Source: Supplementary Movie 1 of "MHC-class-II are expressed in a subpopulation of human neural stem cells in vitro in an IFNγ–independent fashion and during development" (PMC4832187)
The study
The authors compare how human neural stem cells (hNSCs) from embryonic/fetal brain and mesenchymal stem cells from umbilical cord and paediatric fat may be seen by the immune system, looking at MHC proteins and at behaviour in co-culture with T cells.

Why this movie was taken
It is part of a functional co-culture test. hNSCs were grown as an adherent, semi-confluent monolayer in a 12-well plate (about 50,000 per well), and about 500,000 purified human blood T lymphocytes from an unrelated (allogeneic) donor were seeded on top. Single panel, greyscale transmitted light (looks like phase contrast), with no fluorescent marker. Inverted microscope with temperature and CO2 control; one image every 10 s for about 10 min, played at 5 frames/s. No clock or scale bar is printed, and the exact delay between adding T cells and the first frame is not given.

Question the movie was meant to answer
How do the T cells and the hNSCs behave towards each other, and do the position, shape or appearance of either cell type change during the recording?

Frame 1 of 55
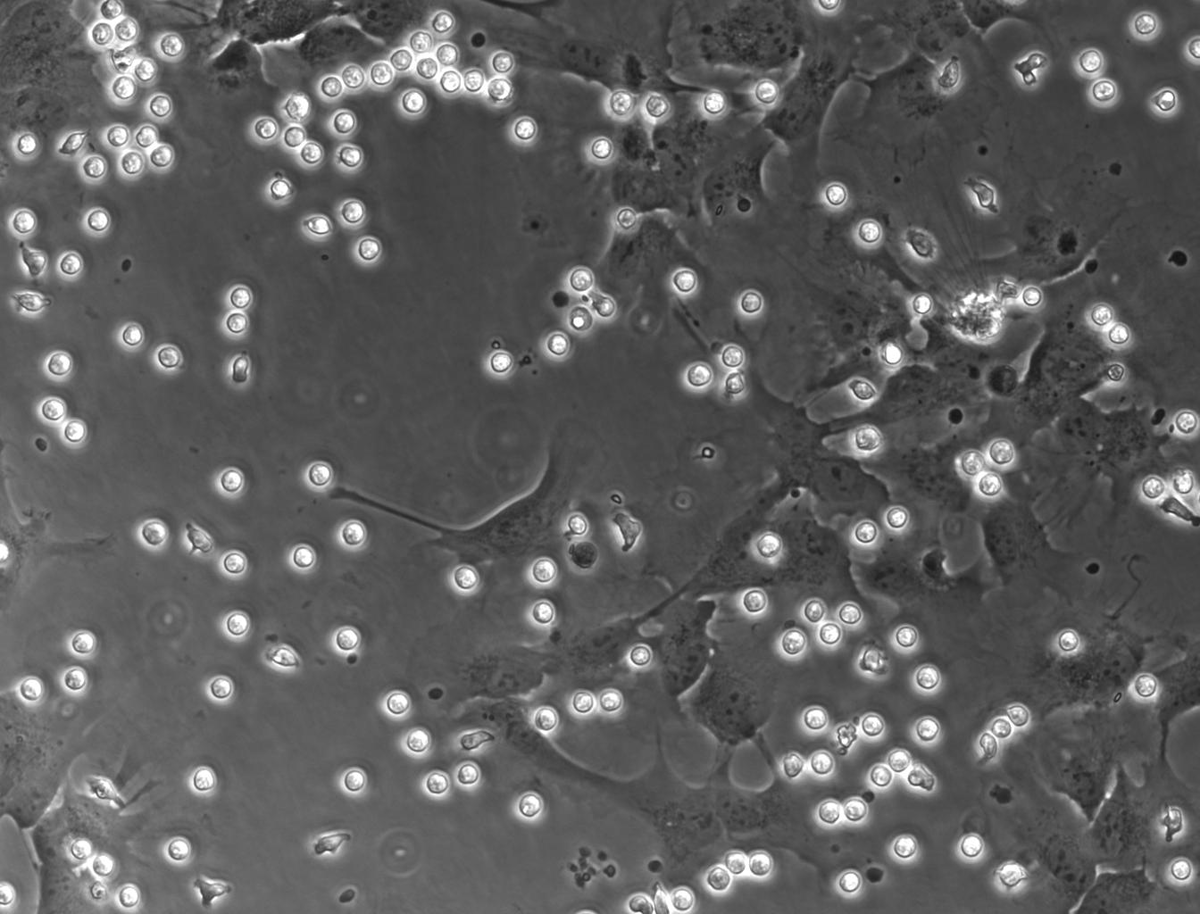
Two human cell populations from different people share this dish. The neural stem cells are anchored to the plastic by integrin adhesions and spread by actin-driven lamellae. They form a broken sheet of thin, phase-dark cells with visible nucleoli, long processes and concave edges stretched between attachment points. The T lymphocytes lie on top and between them, mostly as small, phase-bright spheres, as expected of resting cells with little cytoplasm and weak adhesion.

T cells normally search by polarising and crawling, scanning surfaces with their receptors. From other work, a receptor that recognises foreign MHC (CD8 cells on class I, CD4 cells on class II) can halt the cell within minutes and build a synapse, while killing usually takes longer and proliferation takes days. Ten minutes can therefore test scouting, contact and early shape change, but not the full allogeneic response.

At this moment most T cells are round, and many sit on bare plastic, so clusters there need not involve the stem cells. A minority are elongated or irregular, both on and off the monolayer, probably already polarised and motile. Most stem cells are spread, though the pale, rounded gaps between some of them could be margins already drawing back. One bright, ragged clump is tied to its surroundings by radiating fibres, so it is probably a stem cell that has already lost its spread form, dying or not, of unknown cause. A single frame cannot show whether any contact is stable or any gap is widening.

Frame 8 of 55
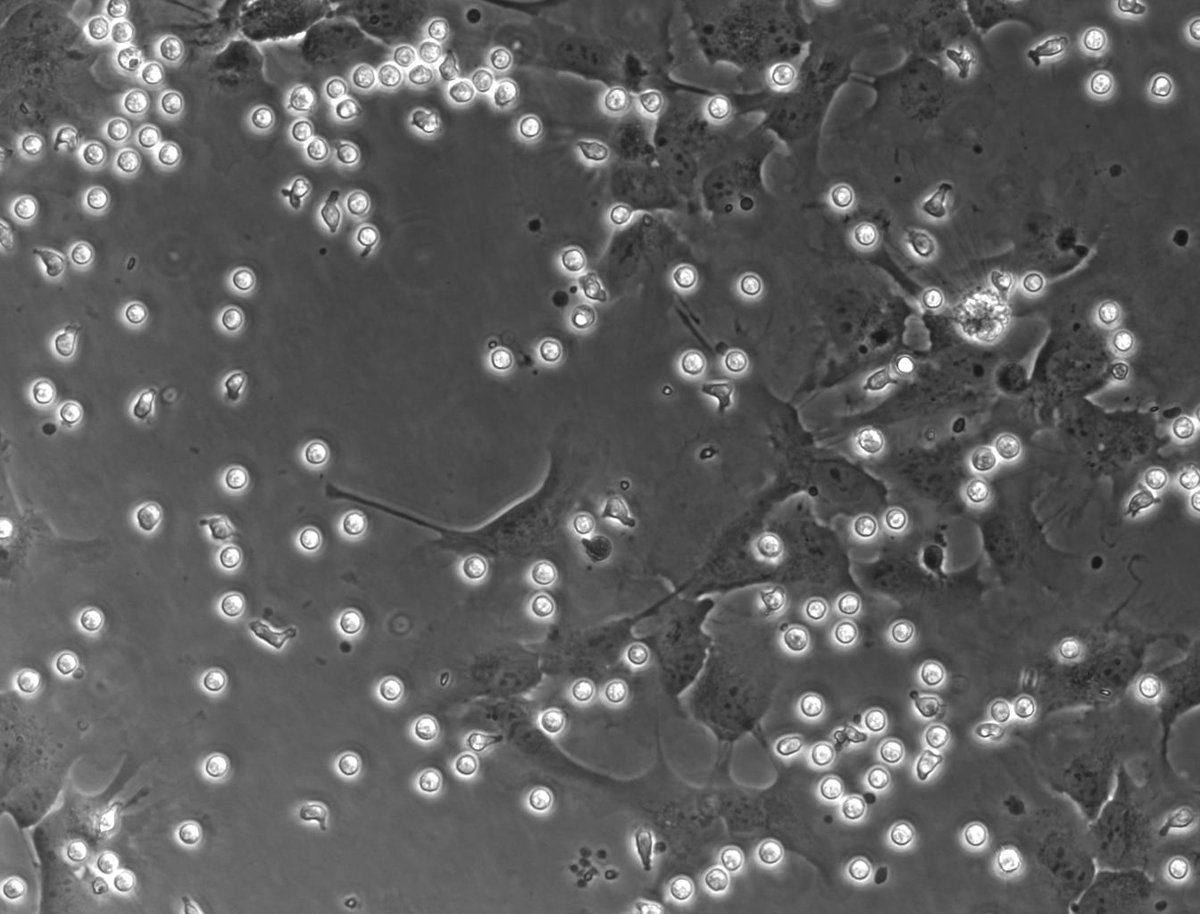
Over these roughly 70 s the T cells behave as two populations. A minority crawls by amoeboid motility, probably with actin pushing out a broad front and myosin contracting a narrow rear. Several cells that were round on bare plastic have become elongated or lobed. One has left its starting place by about two cell diameters, quick but plausible for lymphocytes, and others flex and turn almost on the spot. Because this polarisation begins away from any visible stem cell, local contact is not needed to trigger it; prior activation, chemokines or adhesion to the coated plastic could all contribute.

Most T cells stay spherical. Those on bare plastic slide the same way by up to about a diameter without changing shape, probably carried by fluid because they are barely attached. Round T cells over the stem cells mostly keep their places, so the stem-cell surface probably holds them better than plastic does.

The stem cells stay spread, but some are already giving ground: pale gaps beside the ragged clump and between neighbouring cells open or enlarge. Polarised T cells on the monolayer show mixed behaviour: one keeps its place while another moves about two diameters. This fits scanning and brief pausing, but does not demonstrate antigen recognition or a synapse.

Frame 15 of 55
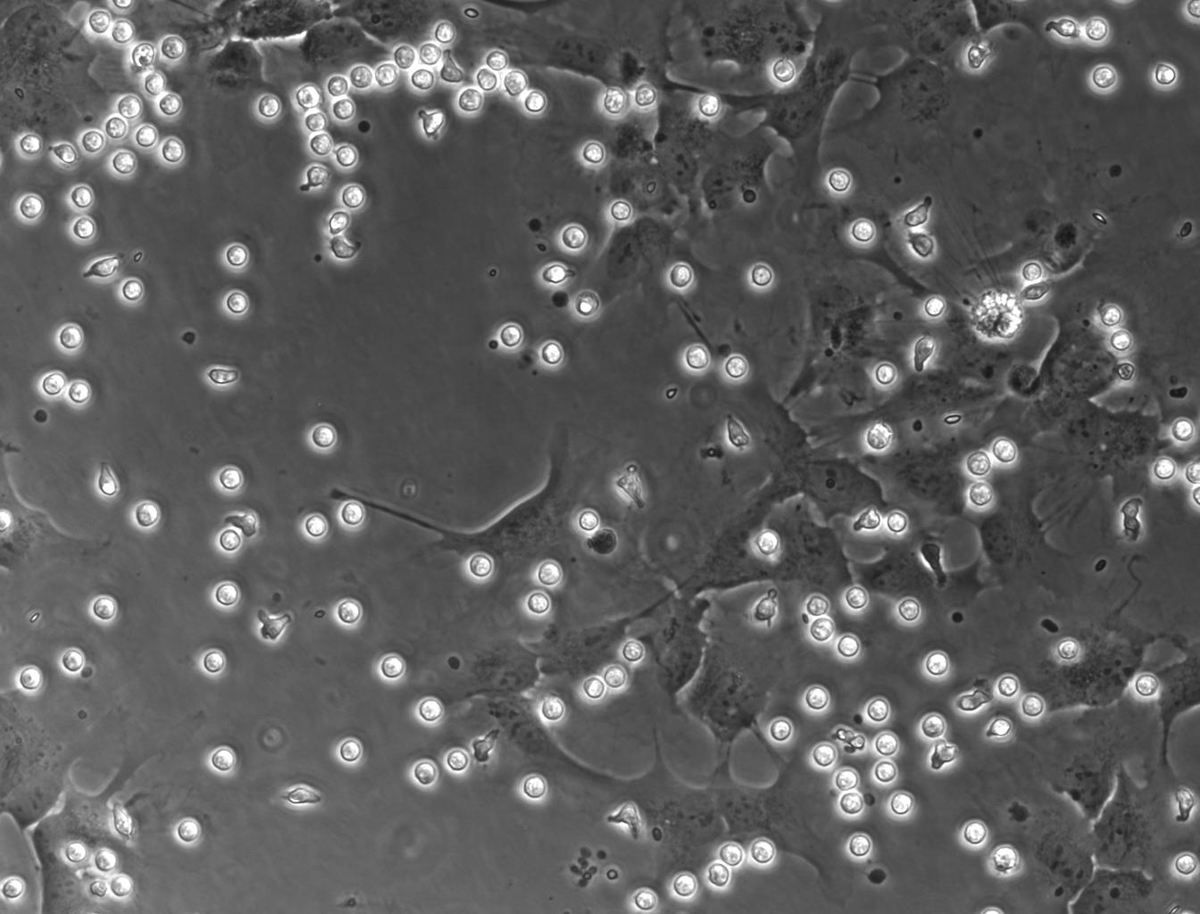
The motile T cells are now travelling, and their polarity proves reversible. One on bare plastic crawls about four cell diameters in roughly 70 s, keeping a tapered body as it goes. If its diameter is about 7 µm, that is close to 25 µm/min, similar to the fastest T cells reported in brain tissue (PMC8100528). Another covers about two diameters in a different direction, so these cells show no shared target. Others turn almost in place, and one elongated cell rounds up within about 30 s while a nearly round one stretches out. Such switching probably reflects actin fronts and myosin-contracted rears being rebuilt as adhesion comes and goes. It means the round cells cannot all be assumed to be fixed in a resting state.

One crawler ends near a stem-cell margin, but random search explains that as well as attraction. T cells over the monolayer also change shape, without visible gathering there. The stem-cell sheet, however, is losing cover. Beside the ragged clump, one stem cell draws its margin back by nearly two T-cell diameters within about 20 s, turning a small hole into a broad gap. Its nucleated body stays spread, so this looks like sudden release of edge adhesions under contractile tension; a polarised T cell crawls nearby, but nothing shows that it is the cause.

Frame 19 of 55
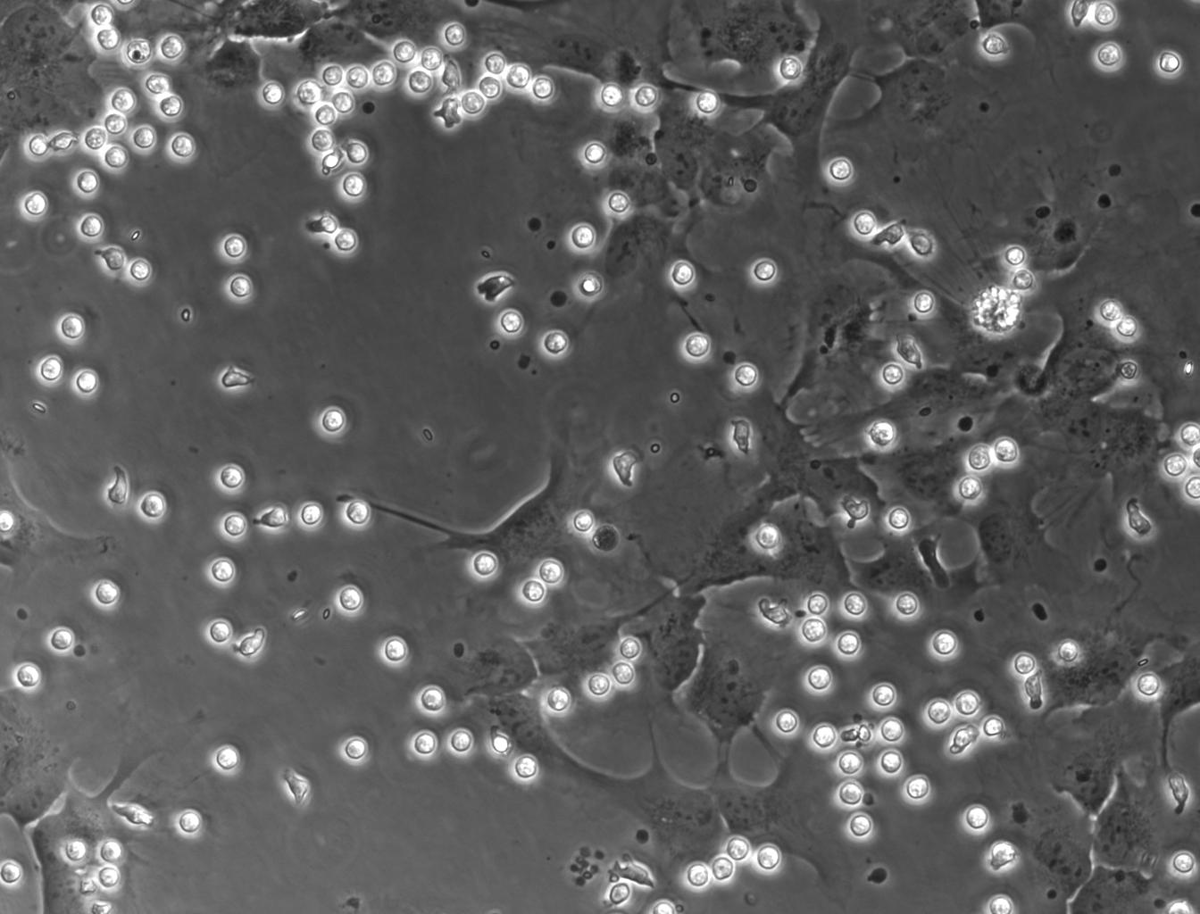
The T cells keep searching, and their polarity now proves to change faster than I described. In a loose group beside the monolayer, two elongated cells become spherical and a round neighbour stretches out, all within about 20 s. This fits actin fronts and contractile rears collapsing and re-forming while the cell stays alive and competent to crawl. Next to a stem-cell margin, another T cell drops a narrow, knobbed extension and repolarises in a new direction without leaving.

Two crawlers argue against simple attraction to the stem cells. One moves some two and a half diameters over bare plastic, away from the nearest monolayer patch, while its round neighbours barely shift; another leaves a stem-cell edge by about two diameters. Contact can therefore be brief, although one polarised cell over the monolayer lingers.

Within the group, one small multi-lobed body reshapes every 10 s, possibly a blebbing, dying cell. The stem cells make no new large withdrawal over these 40 s, though gaps already open between them stay open and the tip of one long process begins to creep inward.

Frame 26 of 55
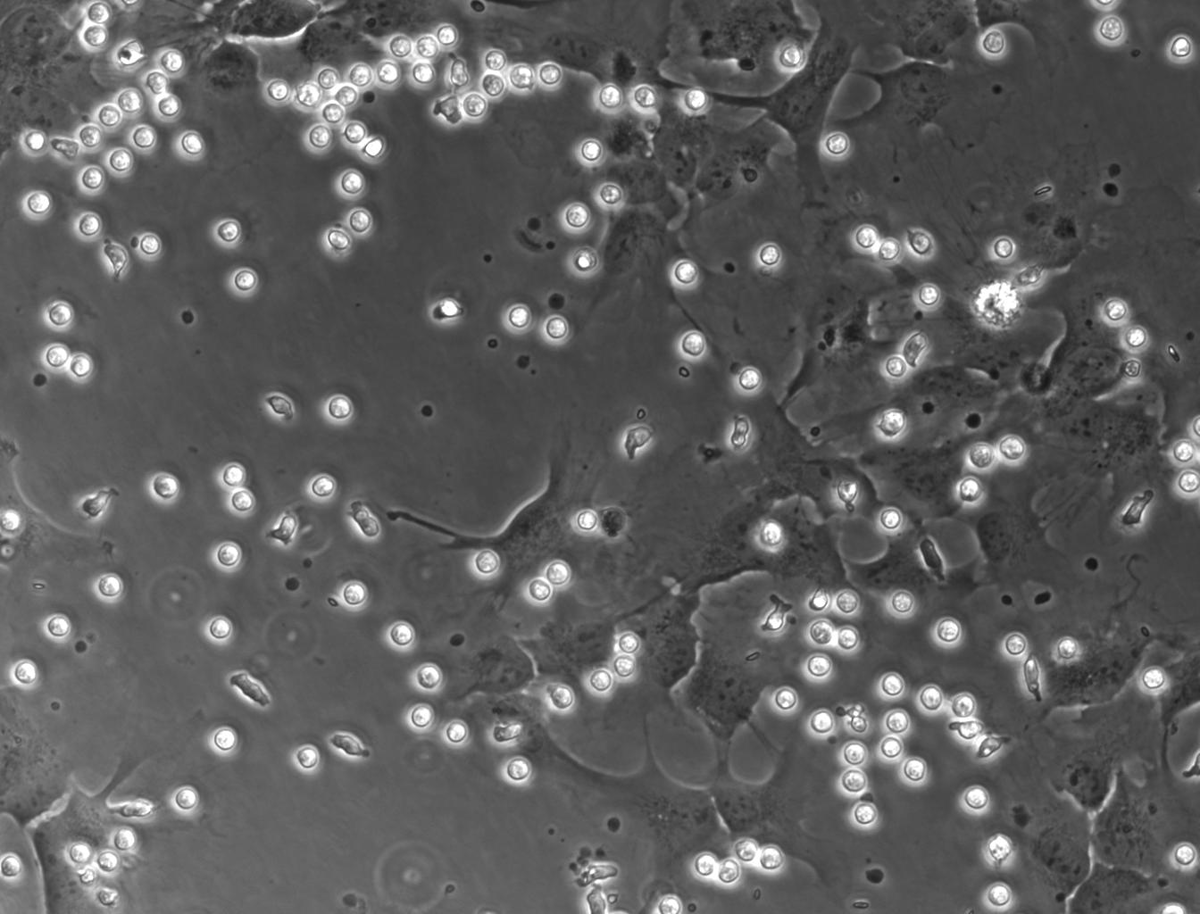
A stem cell now shortens a whole process, a larger response than the margin withdrawals so far: the process pulls its tip in by roughly two T-cell diameters, while the rest of that cell's margin stays spread. A round T cell sits beside the tip throughout. The process slips back slightly at first, then faster over the last 20 s, just as this T cell elongates almost in place. The near coincidence allows local signalling or mechanical tugging between them. Equally, the stem cell may have released a tail adhesion and contracted it by myosin, freeing or stirring the T cell. The early creep began while that T cell was still round. One event cannot establish cause, and neighbouring gaps widening slowly without such a partner point to contraction in several stem cells.

Elsewhere on bare plastic, an elongated T cell rounds up while its round neighbour stretches within about 20 s, so polarity still switches without stem-cell contact. Crawlers continue in different directions. One, after travelling about two diameters, contracts into a compact, highly refractile body, probably lifting off, though early death is possible. Beside the ragged clump, another crawler reaches T cells that have kept their places and rounds up against them, so a small group is forming there.

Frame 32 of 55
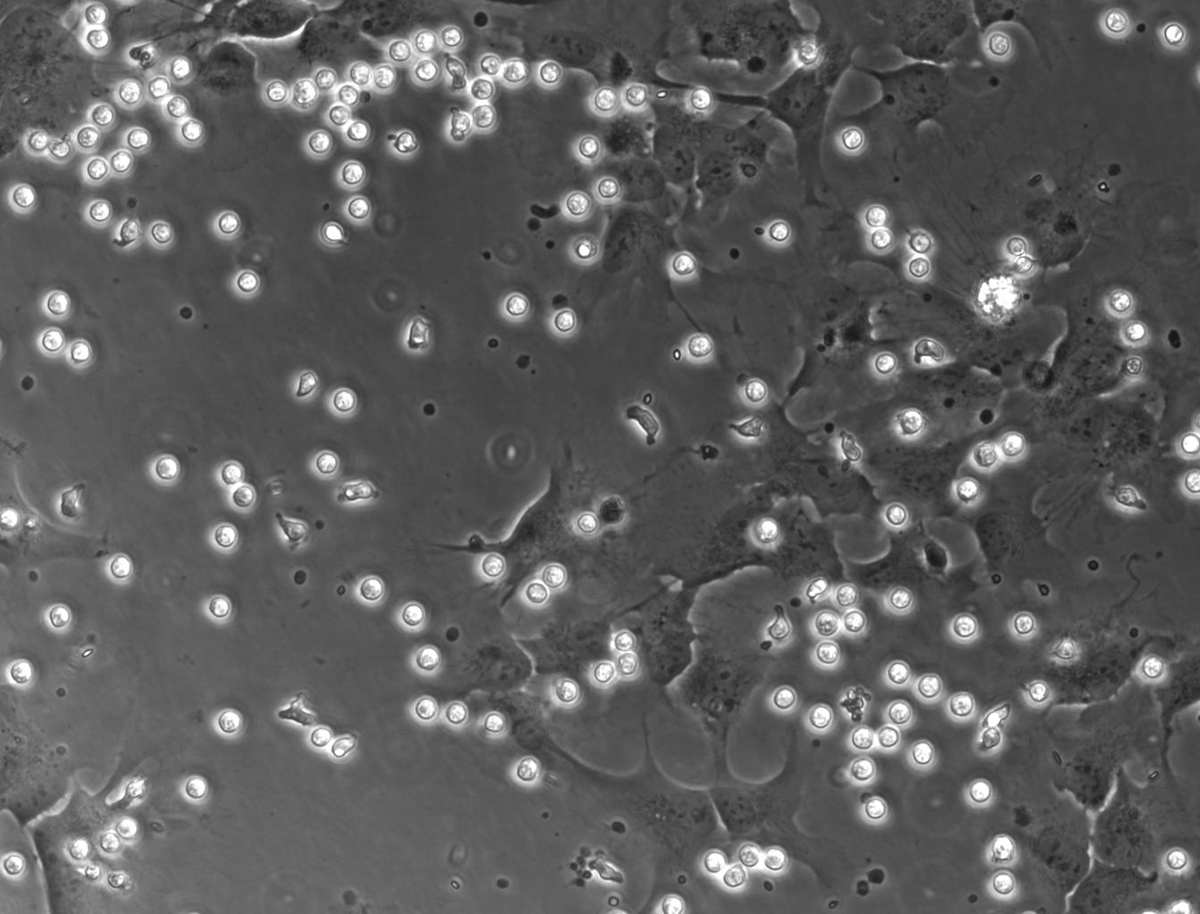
The stem cell keeps pulling in its long process, and the adjacent T cell does not follow. The tip recedes another four T-cell diameters or so within a minute, shortening progressively and leaving a fine thread, probably a retraction fibre still anchored to the plastic. The T cell stays behind, repolarises and moves about a diameter away, so sustained contact or tugging is not needed to continue the withdrawal. This favours adhesion release followed by myosin-driven contraction and elastic recoil, although an earlier T-cell trigger remains possible. The cell's body still holds, but its other edges are beginning to peel, leaving fine fibres on the plastic. A nearby stem cell also lets go: a thin strand stretched across a gap parts within 10 s, and the gap opens wider. Loss of adhesion under tension is therefore not confined to one cell.

The compact, refractile T cell I flagged earlier loses its bright core and spreads again into a lobed, crawling form, making early death unlikely; another T cell on bare plastic now compacts similarly. One crawler covers roughly two diameters and joins two T cells away from the monolayer. Another moves about two diameters across the stem cells without stopping, as expected of continued scanning rather than arrest.

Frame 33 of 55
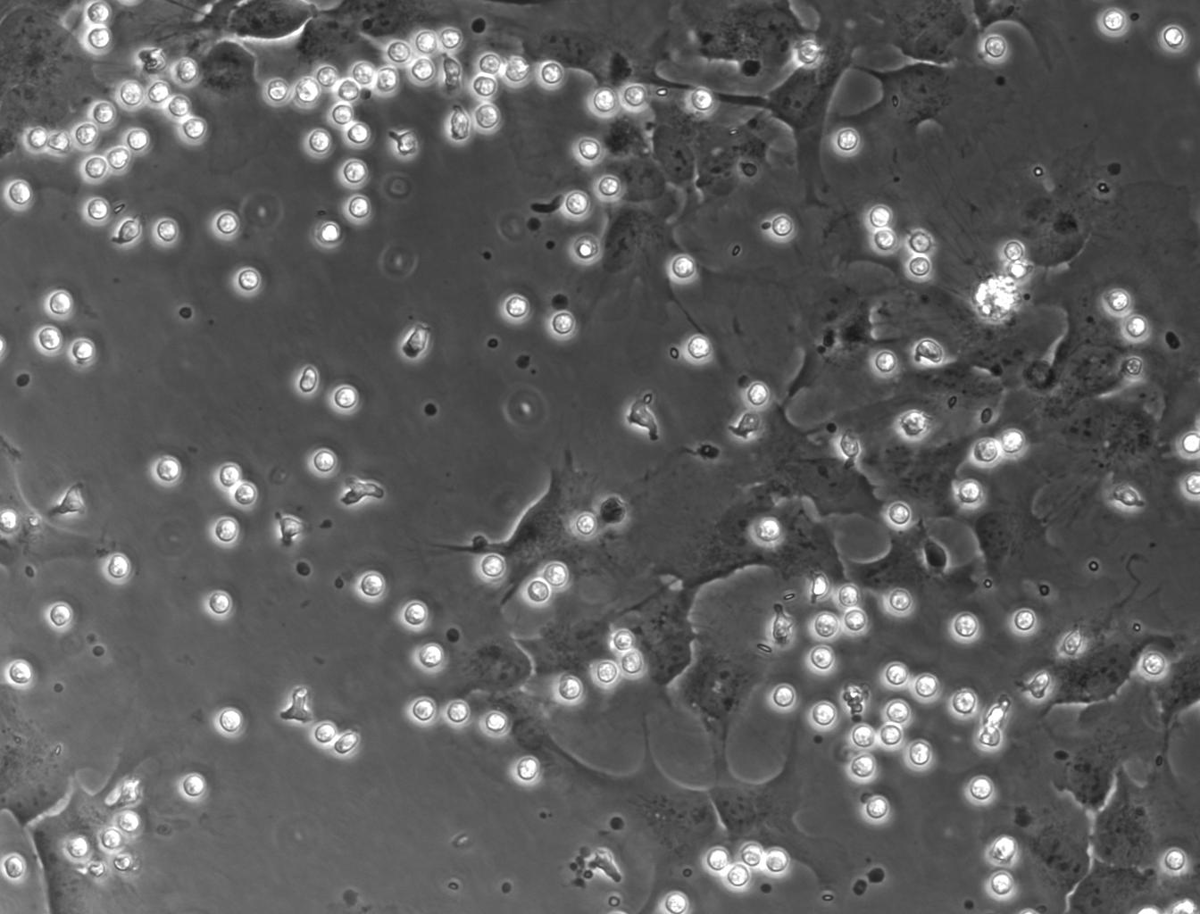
Polarity is switching in T cells touching the stem cells as well as in those away from them, and within a single 10 s step. Beside and over one stem cell, two compact T cells with only short spikes both stretch out almost in place, and the one at the margin puts out a narrow, forked extension. This speed fits local rebuilding of cortical actin and myosin contraction. Their simultaneous change could reflect a shared local cue, but T cells on bare plastic reshape just as fast, so chance is sufficient. The T cell over the stem cell has kept its place there since recording began, mostly round, so it is held in some way. Weak adhesion would do this, but in co-cultures with human astrocytes some T cells in stable contact are also round (PMC8100528), so an early engagement cannot be excluded.

In the nearby group, one cell of a touching pair narrows into a knobbed shape, while most neighbours stay round.

The stem cell under the two T cells keeps its margin. The withdrawing process elsewhere shortens only slightly, its tip now a small knob on the remaining thread, while fibres left along that cell's other edges show that it is losing hold there too.

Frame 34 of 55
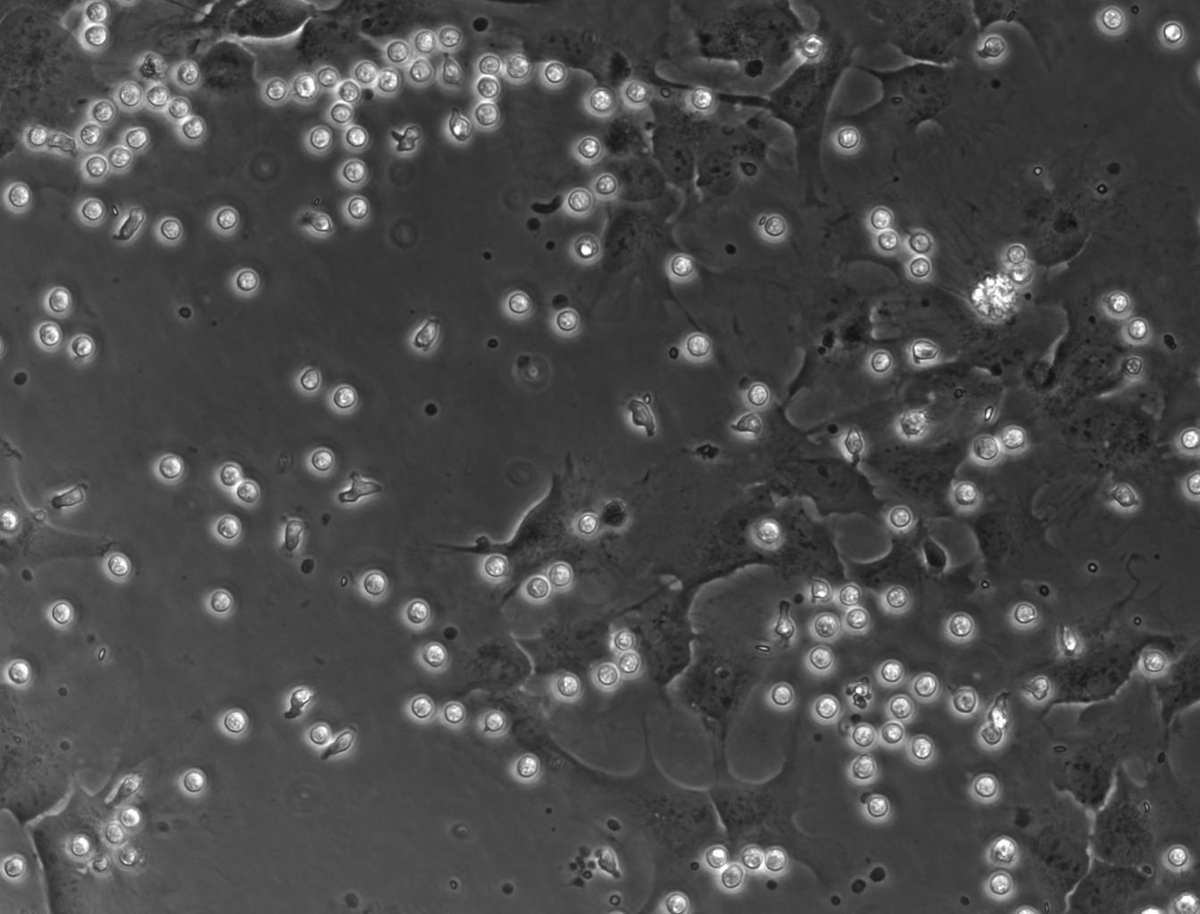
The T cells keep rebuilding their shape faster than they travel, and the extensions that touch stem cells prove short-lived. Within this 10 s step, the T cell at the stem-cell margin draws in its narrow extension and becomes a compact body with a small hook, while its neighbour over the same stem cell stays stretched and tapers further. Their shapes now diverge, which weakens the shared cue I considered. Brief probing is likelier than a stabilised synapse, though 10 s cannot exclude a longer engagement.

On bare plastic, a round T cell beneath the crowded upper group sprouts a pointed extension, and a three-pronged cell gathers into a slimmer body. This probably reflects competing actin protrusions, with myosin contraction withdrawing the losers, without needing stem-cell contact.

The stem cells hold their margins, and the withdrawn process shows no clear further shortening, so its retraction has slowed or paused.

